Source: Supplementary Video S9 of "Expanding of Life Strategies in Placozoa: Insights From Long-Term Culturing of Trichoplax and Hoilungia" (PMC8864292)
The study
The authors keep four kinds of placozoans, small flat marine animals without organs, in dishes for years on algae or rice, and record body shape, feeding, movement, reproduction and regeneration under different food and water conditions.

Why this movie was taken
It is part of the description of rounded structures, called "spheres", seen in some cultured animals. The animal is Trichoplax adhaerens (H1, Grell strain). No treatment is stated for this movie. It appears to be transmitted light, with no fluorescent marker: colours are natural or from the optics. Single panel; an arrow and the word "sphere" mark the structure in the first frame. The blue circle with crosshair is an overlay not explained in the paper. The field of view differs between the first and last frames. Frame interval, playback speed and scale are not given.

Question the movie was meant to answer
What does the labelled sphere look like, how does it relate to the neighbouring tissue, and does either change during the recording?

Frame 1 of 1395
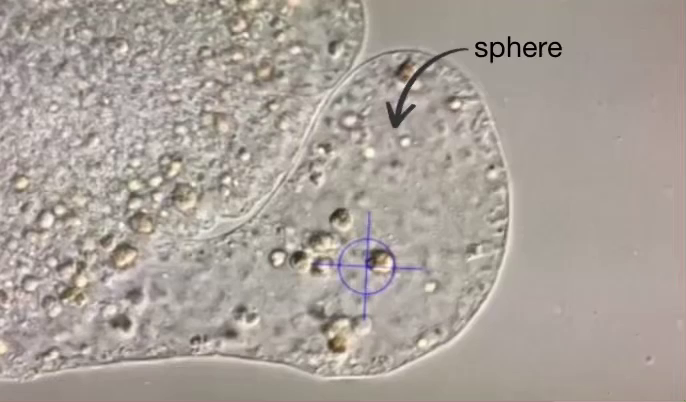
Trichoplax is a flat animal without organs: a thin upper epithelium and a thicker lower one, both ciliated, enclose a layer of branching fiber cells. From other work, the lower epithelium glides on cilia and secretes enzymes that digest algae outside the body, with gland and lipophil cells taking part, while the upper epithelium carries refractile lipid-rich "shiny spheres" and can contract quickly. Fiber cells are phagocytes with large inclusions; their contractility is often assumed but not demonstrated in the animal [PMC8639732]. The movie asks how a rounded outgrowth, a "sphere", is built and whether it or its parent tissue changes.

At the start, the sphere is a swollen lobe still joined to the body: tissue runs into it through a broad bridge along one side, while a narrow, deep cleft separates the two epithelial margins on the other. The body is packed with fine granular texture, as expected of crowded cells, whereas the lobe is clearer, with scattered inclusions, some clustered near its base. In other work, spheres with cavities are described as upper epithelium with fiber cells [PMC11747439], so the lobe is probably clear because the thick lower layer is missing there, perhaps around fluid; one focal plane cannot prove either. The brownish, refractile bodies could be shiny-cell lipid or fiber-cell phagosomes and vacuoles. Whether the lobe is separating, or is just a fold, cannot yet be judged.

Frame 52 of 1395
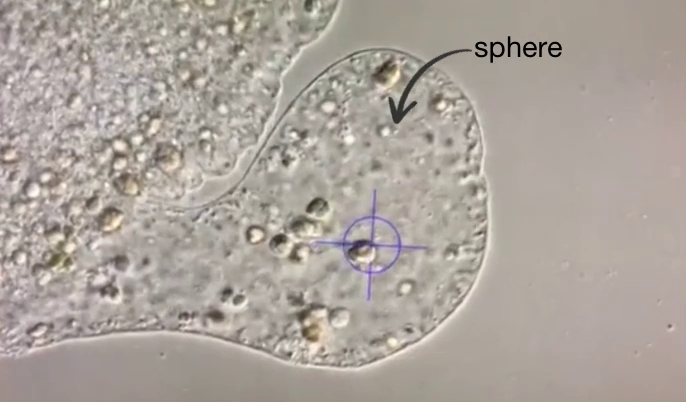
The body and its sphere are moving apart, with the body shifting about twice as far across the view as the sphere. Inclusions deep in the body travel with its edge, so the whole body is moving, not just its rim contracting. Ciliary gliding is the likely drive, though cilia are not resolved. The cleft peels open from its outer mouth inward, while a small pocket at its inner end also widens; midway between them the two margins stay closest. As the contact is released, the body margin changes from a mostly smooth line into scallops, with small rounded bulges between indentations. The sphere's opposing margin stays smooth, so the two sides behave differently. Uneven contraction in the body's epithelium would explain the scallops, since placozoan epithelial cells are known to contract quickly; a slight folding of the rim through the focal plane could add to them.

The sphere's outer wall also gains a shallow notch, so it is pliable. Its inclusions keep nearly the same arrangement as the whole animal shifts, which suggests they are anchored in tissue or to the wall and weakens the idea of loose contents in a freely stirring fluid. The connecting bridge does not clearly narrow, so there is no sign yet of the sphere pinching off.

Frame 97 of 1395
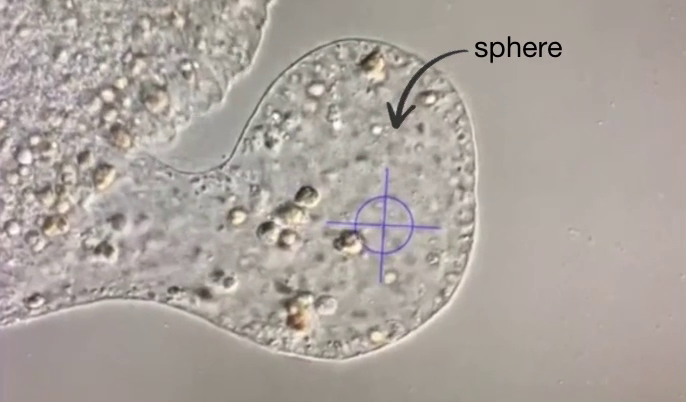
The body keeps moving bodily away from the sphere, and the bridge bends between them like a hinge. Inclusions deep in the body travel together with its scalloped edge and turn slightly, about 8°, and displacement falls off gradually through the bridge toward the sphere, whose contents barely change position relative to one another. The narrow cleft therefore opens steadily into a wide bay. The body is probably gliding on its ciliated lower epithelium, with contractile cells helping to bend the tissue, although neither cilia nor contraction is resolved. The sphere is not a fixed anchor: compared with particles drifting in the water around them, both parts move, in diverging directions, so the movie does not show which one drives the parting.

The bridge swings without clearly thinning or lengthening, so this is flexing rather than pinching off. The sphere's outer notch smooths out early in the interval, showing a transient deformation of an elastic wall. Its rounded form holds while the body moves, consistent with internal pressure or a taut epithelium, and its inclusions again look anchored.

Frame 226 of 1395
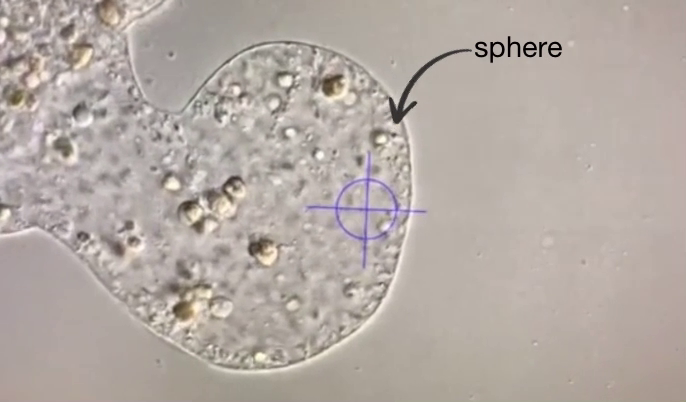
The sphere is turning together with its body, while the bridge between them bends further and becomes shorter and broader. The sphere's inclusions, from the tight central cluster to the large refractile bodies near its rim, swing through a similar modest angle and keep their spacing, so the sphere rotates nearly as one piece. Inclusions in the bridge swing further and draw closer to that cluster, placing most of the deformation in the bridge. Its outer margin folds from a gentle curve into a sharper bend, and the waist widens, the opposite of pinching off.

Ciliary gliding of the body probably supplies the torque, with fiber cells or contractile epithelium shortening the bridge; tilting or compression of the tissue could contribute. As the scalloped body rim withdraws, a smooth epithelial margin becomes visible continuing from the bridge into the body. The rim therefore probably overlapped this margin earlier, and part of the apparent cleft widening was the fold uncovering it.

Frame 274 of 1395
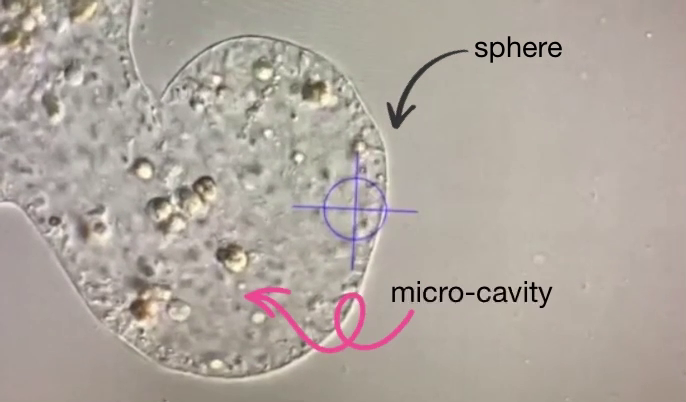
The body and sphere are folding toward each other around the bridge, so the open bay between them closes steadily to a narrow V. Inclusions on the body side swing furthest, those in the bridge by less, and the sphere's own least, with the four-part central cluster and its large neighbours holding their spacing. The bridge therefore still takes most of the bending. Because the bay has both opened and closed without a narrowing neck, this is reversible flexing, not separation. Body gliding on cilia with local contraction remains the likely drive, though neither is resolved.

The sphere's outer wall flattens slightly but stays smooth, so it yields without losing its rounded form.

The authors now label a "micro-cavity" inside the sphere, at a pale patch with few inclusions. That fits a fluid space beneath epithelium, with inclusions probably held in or against its walls, but no lining is visible. Texture changes near the cleft probably reflect tissue tilting through focus.

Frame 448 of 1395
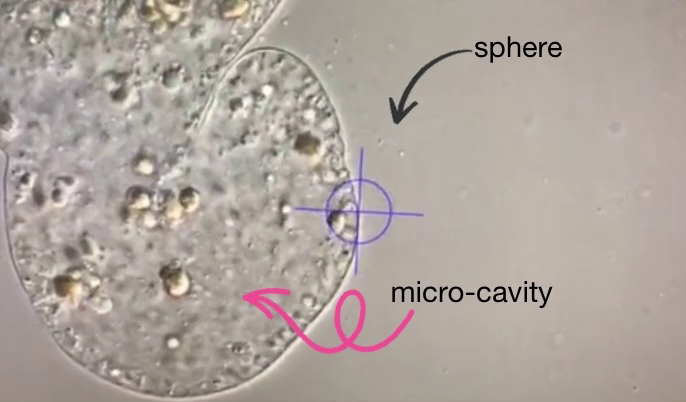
The body is folding against its own sphere, and the bay between them has now shut. The body margin swings over until it meets the sphere's margin along a long oblique seam. That seam stays visible, so the two epithelia are touching or overlapping, with no evidence of fusion. Opposite the seam, the bridge's outer margin unbends into a convex curve continuous with the sphere, as expected when tissue wraps around the closed side of a hinge. Ciliary gliding with contraction on the cleft side probably drives this; neither is resolved.

The sphere turns as well, its large inclusions swinging by roughly similar angles, but it now deforms more. Its part beside the seam narrows, and a gap opens within the four-part cluster late in the interval. This qualifies the earlier near-rigid description: its inclusions are held in compliant tissue, although tilt could exaggerate the gap. The pale labelled region persists without a resolved lining, and the broad bridge still argues against separation.

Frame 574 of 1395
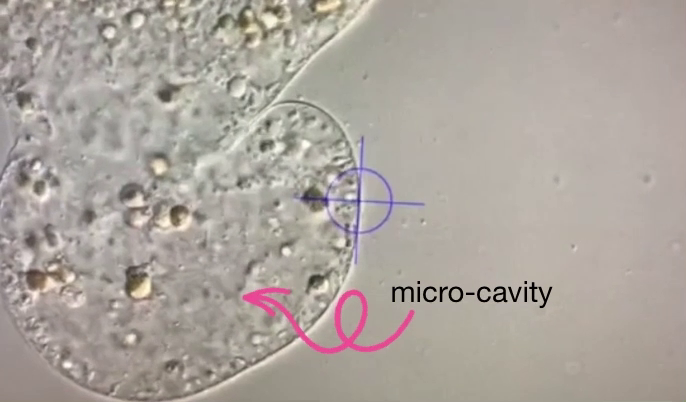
The body and sphere are now turning together in the same direction, with the fold between them held shut. The sphere's large inclusions, including the dark one near its outer rim, swing by a similar angle around the central cluster and mostly keep their spacing. Inclusions on the bridge side swing less, and those in the body slightly more, so the joint still takes up some bending. Uneven ciliary traction beneath the animal would explain such slow, steady turning, though cilia are not resolved.

The gap inside the four-part cluster persists, so it was probably a real rearrangement rather than momentary tilt. The seam tilts with the tissue and fades at its inner end, probably from a change in overlap or focus; the margins still part in a sharp outer notch, so fusion is not shown.

A row of small granules becomes clearer between the seam-side tissue and the pale micro-cavity. It could mark the cavity's edge or an internal fold, but it does not prove a lining. The bridge remains broad.

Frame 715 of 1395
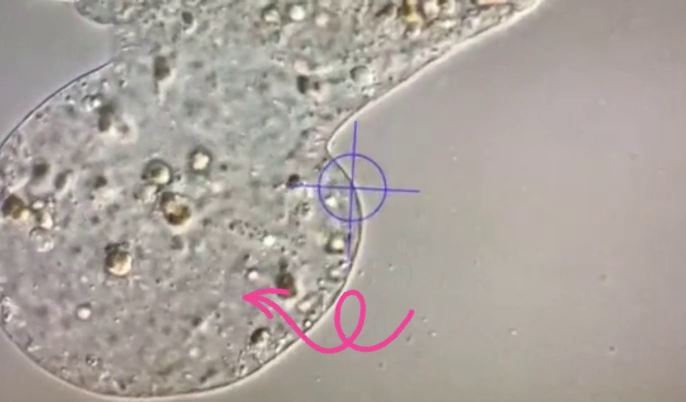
The fold between body and sphere is now undoing itself as the body slides across the bridge and both parts keep turning the same way. The seam shortens from its inner end outward, then its sharp notch rounds into a shallow concavity, with no obvious tear. This fits a crease flattening, although overlap or focus could hide part of the margins. On the opposite side the convex margin bends inward where it meets the body, so the hinge has swung the other way. The bridge stays broad; indentations on both sides make a waist without showing separation.

Inclusions in the bridge swing furthest around the central cluster, up to about 50°, while those beside the former seam and across the far side swing about 25–35°. Tissue on the newly indented side also turns on itself by about 42°, compared with about 26° at the far side, so the sphere is being sheared, and two cluster members draw into overlap. Uneven ciliary traction with relaxing contraction probably drives this; neither is resolved.

The granule row turns with the sphere, which favours a structure held in its tissue over a passing focus effect. The micro-cavity region remains pale, still without a clear lining.

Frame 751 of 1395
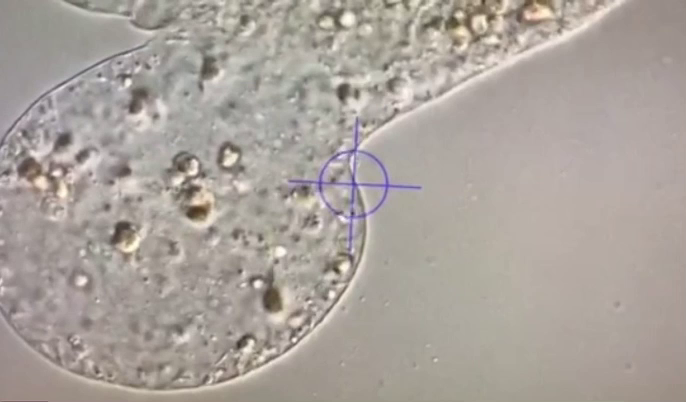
The sphere keeps turning a little faster than its body, which glides past its top and turns by about 8°. The sphere is still sheared rather than rigid: tissue on the newly indented side turns by about 13°, the far side by about 9–10°, much the same proportion as before, while the central cluster keeps its spacing. Motion is steady, without a twitch, which suits ciliary traction better than a sudden contraction, though cilia are not resolved.

The mismatch with the body is absorbed at the bridge, which turns by an intermediate amount, about 11°. On the former seam side the concavity becomes shallower and the margins run more nearly in line. On the opposite side, a small lobe of the body's rim draws toward the sphere's wall, narrowing that cleft into a new crease. The extra turning of the sphere's tissue therefore lies on the side where the new fold is forming. The neck does not thin, so the bridge is still flexing.

The granule row becomes harder to follow, probably because tissue tilts through focus, so it remains weak evidence for a micro-cavity border.

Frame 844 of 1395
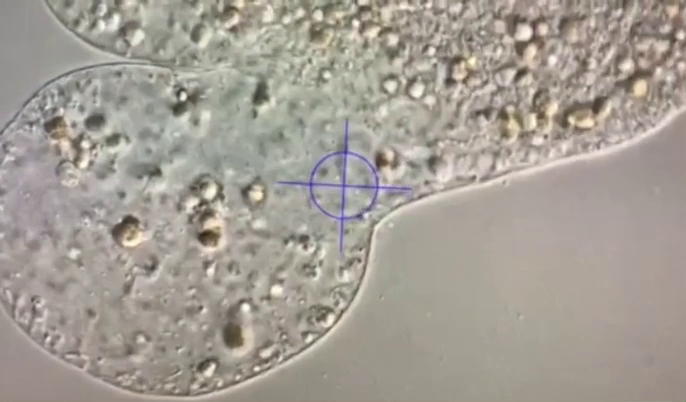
The sphere still turns more than its body, which advances toward it and folds against it on the side away from the former seam. Large inclusions throughout the sphere circle the refractile one beside the central cluster by about 20° and largely keep their spacing; the crease side turns by about 22° and the far side by about 17°, so a mild shear continues. The bridge inclusions nearly match them, while the body's tissue turns only about 10–13°. The hinge therefore lies on the body side of the bridge. Ciliary gliding that pushes the body over the joint probably drives this steady motion, although cilia are not resolved.

The crease begun earlier deepens into a seam as the body's rounded rim comes to lie along or over the sphere's smooth wall. Both margins remain distinct, so fusion is not shown, and the bridge stays broad.

As more of the body enters view, densely packed inclusions give way gradually through the bridge to the sphere's sparse interior. This suggests continuous tissue rather than a sealed-off compartment. The cells could be fewer or more dispersed there, perhaps around fluid, or the thick lower layer may end at the bridge and leave mainly upper epithelium and fiber cells in the sphere.

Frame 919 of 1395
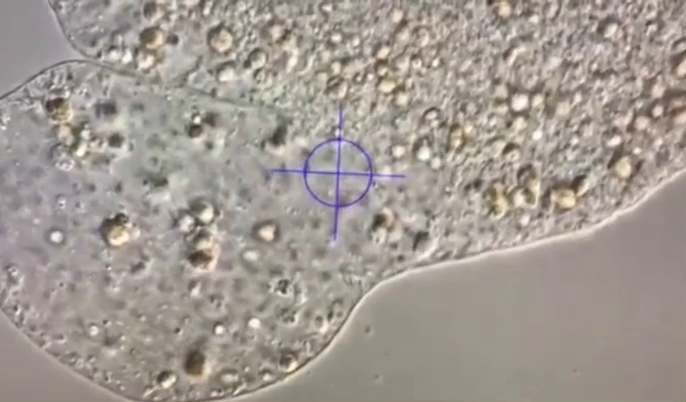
The body is now sliding across its sphere almost without turning, while the sphere keeps rotating. The row of yellowish inclusions near the body margin travels steadily and holds its angle; most sphere inclusions swing about 10–17° around the large refractile one. The hinge on the body side of the bridge therefore takes up the difference. Continued ciliary gliding probably drives this, with no visible twitch to suggest sudden contraction.

The sphere also yields. Inclusions beside the seam turn less than those on the bridge side, and its wall straightens where the body's rim presses along it, lengthening the seam. Both margins stay traceable, fading only at the inner end, so contact or overlap remains likelier than fusion. On the opposite side, the sharp notch relaxes into a shallow S-shaped margin.

Densely packed body tissue moves closer to the pale interior as the bridge shortens slightly. The sparse region nevertheless stays sparse, so crowded cells are not visibly flowing in. The bridge remains broad, giving no sign of separation.

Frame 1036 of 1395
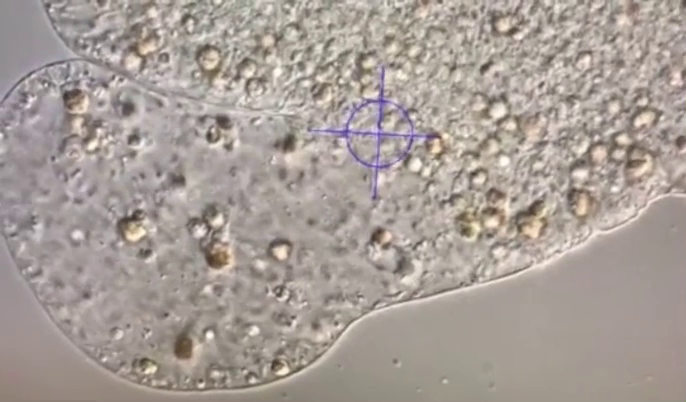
The body is now pressing into the bridge more than it is turning the sphere, so the joint is shortening. The row of yellowish inclusions advances with little rotation, fastest early, while the neighbouring bridge inclusions hardly advance. The distance between them shrinks by about a quarter without a change in their order, which suggests the tissue is being compressed rather than crowded cells streaming into the sphere. Body gliding on cilia or shortening by fiber cells could do this; neither is resolved, and tilt may exaggerate it.

The sphere's turning has slowed: inclusions away from the seam swing only about 5–8°, and tissue beside the seam hardly turns at all, as if the body's rim holds it back. The sphere narrows slightly between the seam and its outer wall, yet stays rounded and keeps its pale interior, as a compliant, perhaps fluid-filled lobe would.

The bridge's outer concavity flattens, and a small notch forms farther along the body rim, probably the epithelium buckling or contracting. Along the seam both walls become clearer as a close pair of lines, further evidence against fusion. The bridge is broader and shorter, the opposite of pinching off.

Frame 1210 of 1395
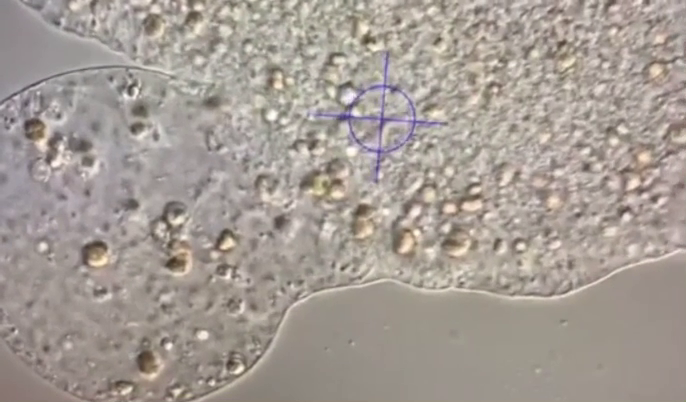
The body is now driving into the bridge hard enough to buckle it. The row of yellowish inclusions moves toward the sphere and swings by roughly 40°, while sphere inclusions shift less and turn the opposite way, by about 15–20° on the neck side. The gap between the row and the sphere's nearest large inclusion shrinks by over 40%, fastest late on. The earlier rim notch is carried toward the neck and the margin beyond it swells into a broad lobe, as expected when tissue is pushed from behind. Ciliary gliding with local contraction is probable, but neither is resolved.

The sphere shears, since its inclusions across the neck turn while those along its outer side hardly turn at all. Its pale interior stays sparse, so crowded body cells are still not seen streaming in.

Late in the interval the body's rim peels off the sphere's wall from the outer end. The wall bows outward again without a visible tear, strengthening the case for reversible contact over fusion. The neck stays broad.

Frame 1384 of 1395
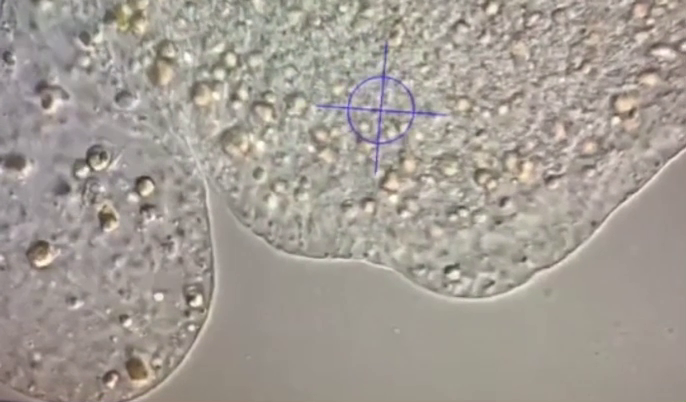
The body is folding back against its sphere on the side opposite the former seam, so the hinge has reversed and the buckle at the neck has become a deep crease. The body swings by about 33°, while its row of yellowish inclusions beside the neck turns only about 15–18°, so the body bends toward the joint. The sphere's neck-side inclusions turn the opposite way by about 30–38°, and those near the outer wall by about 14–19°, so the sphere still shears. The earlier rim notch sharpens first; its shoulder then merges into the sphere's smooth wall, and a seam runs inward from it. Meanwhile the former seam opens before leaving view. Body gliding on cilia with contraction on the crease side probably drives this; neither is resolved.

Fine strands converge on the crease: probably folded epithelium, possibly fiber-cell processes. Short thin lines travel with the central cluster, consistent with tethering.

The neck is no longer fully visible, so its width cannot be judged. Across the movie, the sphere behaves as a compliant, sparsely filled lobe flexing reversibly on continuous tissue, with no separation seen.

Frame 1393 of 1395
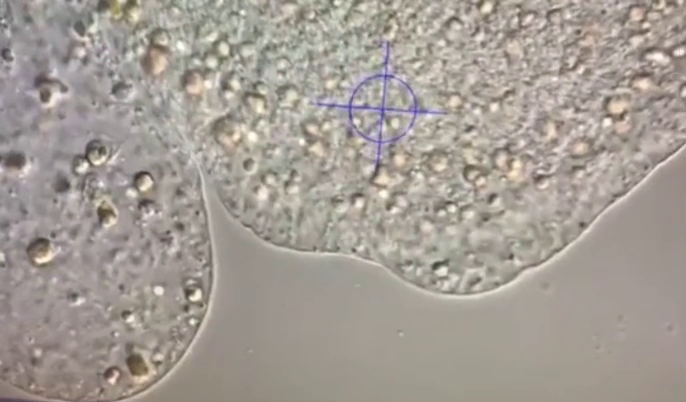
The body is still gliding toward the sphere and turning only a degree or two, while the sphere itself barely moves. The large yellowish inclusions beside the crease shift inward along the sphere's wall about three times as far as the sphere's inclusions, which keep their spacing, so the two tissues slip past each other at the fold. That again favours two separate epithelia in contact over fusion. The tip of the cleft is blurred and moves inward little or no more than the sphere's own tissue, so over these few frames the contact is neither clearly peeling open nor sealing.

The pace is steady, without a twitch, and fits ciliary gliding, which remains unresolved. The fine strands at the crease and the rim's broad lobe persist. The sphere ends rounded and sparsely filled, with no separation seen, though the neck lies largely out of view.

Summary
Trichoplax is a flat sheet of two ciliated epithelia enclosing fiber cells. From other work, cilia move it and contractile epithelial cells help change its shape. Here its sphere behaves as a compliant, rounded lobe on continuous body tissue, bent at the bridge as body and sphere move relative to each other; the movie does not show which one drives. Real time is unknown, so times are frame numbers.

The body first lies across a narrow cleft from the sphere (1), moves away bodily (1–97), then folds back until their margins meet (274–448). The two turn together (574), and the fold opens as the hinge swings the other way (715). The body next presses along the sphere's opposite side (844–1036), shortening and buckling the bridge (1036–1210). That contact peels open (1156–1210) before a new crease forms on the first side (1384–1393).

The sphere rotates, flattens and shears through most of the movie but stays rounded and sparsely filled. Uneven ciliary traction with local contraction probably drives this; neither is resolved. Separation and fusion were not seen.

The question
The movie answers partly. The sphere is a smooth-walled, rounded lobe with scattered refractile inclusions and a paler interior than the crowded body (1, 274, 1036). A broad bridge joins it to the body, with inclusions thinning out gradually across it (844, 1036); elsewhere the two margins only touch or overlap (448, 1036). The relationship changes repeatedly and reversibly through bending, contact and peeling, while the sphere changes only modestly in shape.

The labelled micro-cavity (274) fits a fluid space, but one focal plane shows no clear lining. In other work, spheres with cavities are upper epithelium with fiber cells [PMC11747439], and a neighbouring video labels a folded lower layer beside a similar clear sphere. The paleness here may therefore mean that the thick lower layer is absent. The movie does not show how the sphere formed or whether it later detaches; the neck is largely out of view at the end.

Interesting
First, the sphere's inclusions mostly keep their neighbours while it turns and shears, and short lines move with the central cluster (1384). Some may lie inside fiber cells, whose processes may tether them across a sparse interior. I am fairly sure they are anchored, but unsure by what. Membrane labelling with confocal stacks, or electron microscopy, would test this.

Second, the body and sphere margins press together, slip and part without a visible tear (448–715, 1036–1210). Their outer surfaces may resist adhesion, preventing self-fusion. Confidence is moderate, because overlap at different heights could look the same. Side-view imaging, and pressing intact against wounded margins, would separate these.

Third, bending concentrates at the bridge, where crowded tissue gives way to sparse. The sphere may be stiffened by internal pressure, the thick lower layer may end there and leave a flexible joint, or the bridge may contract actively. The localisation is fairly clear, the cause speculative. Puncturing the sphere, osmotic shifts and contraction inhibitors, with tracked inclusions and sections through the bridge, could distinguish them.

